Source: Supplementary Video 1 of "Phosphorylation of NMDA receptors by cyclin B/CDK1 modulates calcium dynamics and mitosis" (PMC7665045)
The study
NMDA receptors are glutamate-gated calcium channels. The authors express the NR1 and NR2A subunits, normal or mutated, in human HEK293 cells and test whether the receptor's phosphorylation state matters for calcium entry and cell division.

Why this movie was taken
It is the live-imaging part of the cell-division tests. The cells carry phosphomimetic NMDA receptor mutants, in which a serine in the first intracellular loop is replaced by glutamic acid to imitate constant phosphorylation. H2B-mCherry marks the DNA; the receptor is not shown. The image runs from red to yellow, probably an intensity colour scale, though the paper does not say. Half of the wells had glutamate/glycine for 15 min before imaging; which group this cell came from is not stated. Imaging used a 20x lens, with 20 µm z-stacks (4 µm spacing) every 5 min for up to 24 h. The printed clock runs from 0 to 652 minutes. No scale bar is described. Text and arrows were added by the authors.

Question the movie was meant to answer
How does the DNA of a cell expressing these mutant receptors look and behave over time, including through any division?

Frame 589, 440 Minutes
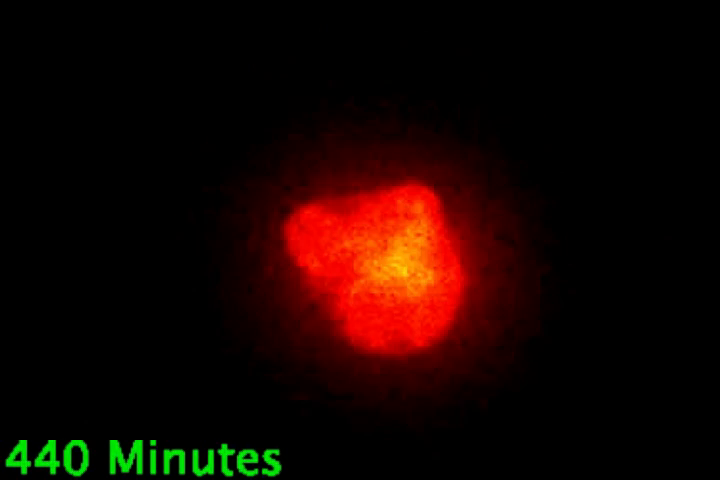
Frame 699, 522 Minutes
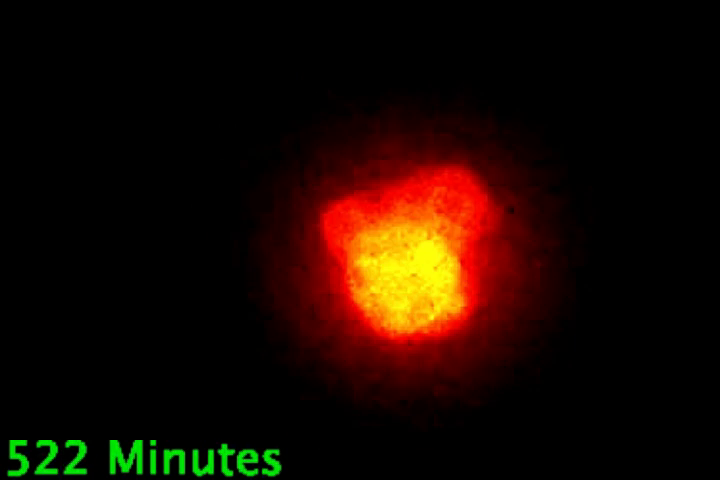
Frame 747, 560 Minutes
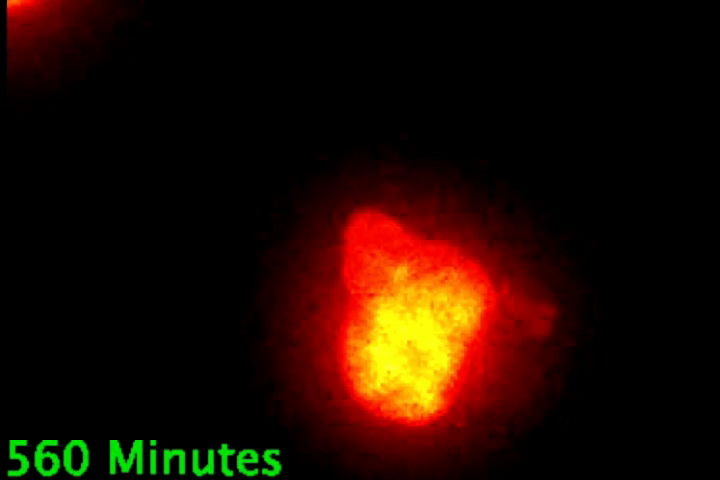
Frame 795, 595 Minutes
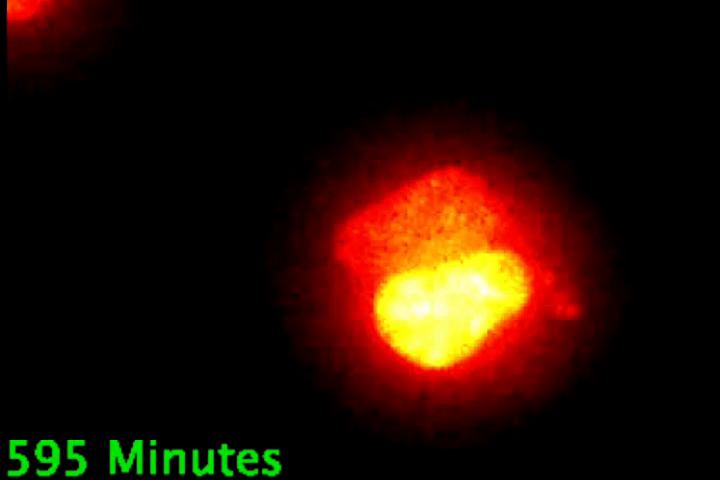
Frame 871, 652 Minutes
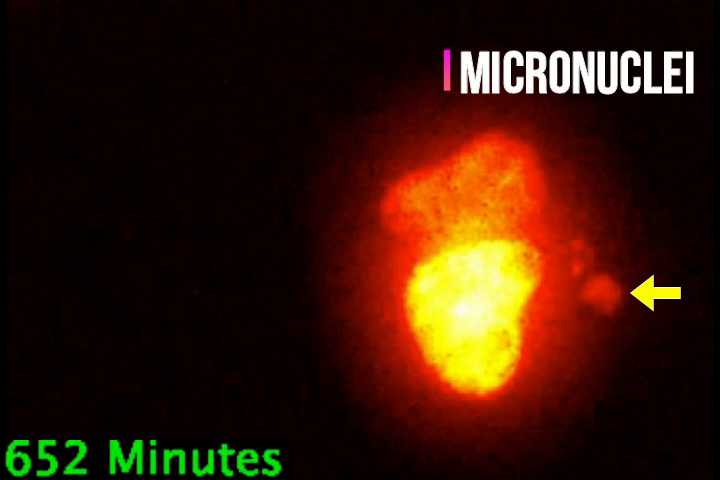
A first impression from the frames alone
Small chromatin bodies become visible only hours after anaphase, first attached to a nucleus by a tapering stalk. Seen: a knob lies on the nuclear edge at about 530-547 min, a stalked body at about 552-560 min, and a separate rounded body with fainter companions at 605-615 min. The authors label these micronuclei. Known: laggards and bridges usually give micronuclei around mitotic exit, but interphase nuclear budding has also been reported in human cells. Inference: the sequence fits delayed extrusion or pinching-off of a lobe at least as well as a micronucleus formed at telophase that was hidden behind the nuclei. The label pair 'lagging' then 'micronuclei' suggests a lineage the frames do not trace. If budding is real, division error and micronucleus are separated by a slow interphase step.

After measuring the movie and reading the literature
Small DNA body appears beside nucleus hours later
In the one cell filmed, a small DNA body becomes steadily visible beside the paired daughter nuclei hours after a faulty division, at first touching them and at the end apart, but the movie cannot tell whether it budded off late or was made at division and hidden until then.

The tests that would prove late budding (separate z-planes, an envelope marker, a control cell) cannot be run on this file, and the nearest substitute came out against it: synthetic bodies laid over the nuclei were missed in 18 of 22 images. What follows is one event in one cell.

A HEK293 cell expressing phosphomimetic NMDA receptors divides with chromosomes off the metaphase plate, found in 24 of 24 images from 61 to 143 min, the first few before a plate has formed. The daughter nuclei come back together and become lobed. The authors label lagging chromosomes and, at the end, micronuclei.

The body the first reader described is real: it is found in 20 of 24 images from 530 to 613 min. From 205 to 510 min hits occur in 2 of 85 images, one of them a separate faint blob at 389 min. A body of amplitude 60 well to the side would have been found (22 of 22), so a lasting free body in open cytoplasm is largely excluded; one hugging or overlying the nuclei is not. The delay is hours but not exact: the clock runs on over a held still, and images come every 3.6 clock minutes against a stated 5.

The order 'stalked, then separate' is only a trend. By eye the body is a hooked knob at 532 min, touching at 538-544, stalked at 549-560, offset at 578-585, touching again at 588 and apart at the end. The contact measure is high in 10 of 21 images, as late as 602 min, and low in only 4, including the first clear view; it is biased toward contact.

Two readings are nearly level: late drawing-out of chromatin held on a nucleus (about 45%), or a micronucleus made at mitotic exit and uncovered late (about 44%). The lack of a lasting free body favours the first; blindness near the nuclei, blurring of the body itself and the off-plate chromosomes favour the second.

The source paper reports micronuclei in this video; in the text read, Figs 7 and 8 and both supplementary PDFs I found no timing, stalk or count. Late budding is known: in HeLa H2B-GFP cells under replication stress 147 of 344 buds arose long after mitosis, though most micronuclei appeared directly after it; stalked interphase buds are described in COLO 320DM cells. Only the setting is new. The finding is a caution that nothing traceable in the frames connects the labels 'lagging' and 'micronuclei'; receptor, calcium and mechanism are untested.

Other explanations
1. Micronucleus made at mitotic exit, hidden over, under or against the nuclei and uncovered late: about 44%, nearly level. For: off-plate chromosomes persist into the last images before segregation; bodies laid over the nuclei are missed in 18/22 images (amplitude 60) and close ones of amplitude 45 in 16/22; the real body itself blurs out and returns; nuclei cover 27-45% of the cell outline and tumble; blob at 389 min. Against: it must stay hidden or unresolved in nearly all of 85 images while the nuclei turn; no lasting free body in open cytoplasm.
2. Degenerating or dying cell with nuclear fragmentation: about 8%. For: strong late brightening of the lower nucleus. Against: smooth outlines and no general fragmentation by 613 min; the movie then ends.
3. Debris, neighbour or display artefact: about 3%. Against: moves with the nuclei in 20 of 24 images; the neighbour is at the top left corner.

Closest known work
Nearest: PMC2851613 (Utani 2010, opened), live HeLa H2B-GFP under low hydroxyurea. Same: buds arising long after mitosis (10 h in Fig. 3E; 147 of 344 buds, 43%), buds that detach into micronuclei (Fig. 3F, rare), and chromatids near the pole or at the side giving micronuclei. It also supports the rival: most of its micronuclei appeared directly after mitosis. Differs: HeLa, replication stress, late buds after apparently normal mitoses, many cells.
PMC3206950 (Utani 2011, opened): stalked interphase buds with lamin B1 broken at the base, coupled to cytoplasmic blebbing, COLO 320DM cells. Differs: markers and serum trigger.
PMC7502055 and PMC6679434: not opened, abstracts only, live imaging of micronuclei.
What is left as new: only the setting, one HEK293 cell with phosphomimetic NMDA receptors after a visibly faulty division; one search on that setting found only the source paper on the receptor.

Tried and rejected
Noise or single-frame artefact: rejected (20 of 24 images). Absence before 510 min as plain insensitivity: rejected for bodies of amplitude 60 well to the side (22/22), not for dim, hugging or overlying ones. Clean one-way detachment: rejected. Tracing the body back to anaphase chromosomes: failed; none is followed past 143-147 min. First detector gave no output and was replaced. Corrected from the first version: image spacing, the '6.5 hours' delay, the detection count, and the freeze as a possible gap in the imaging.

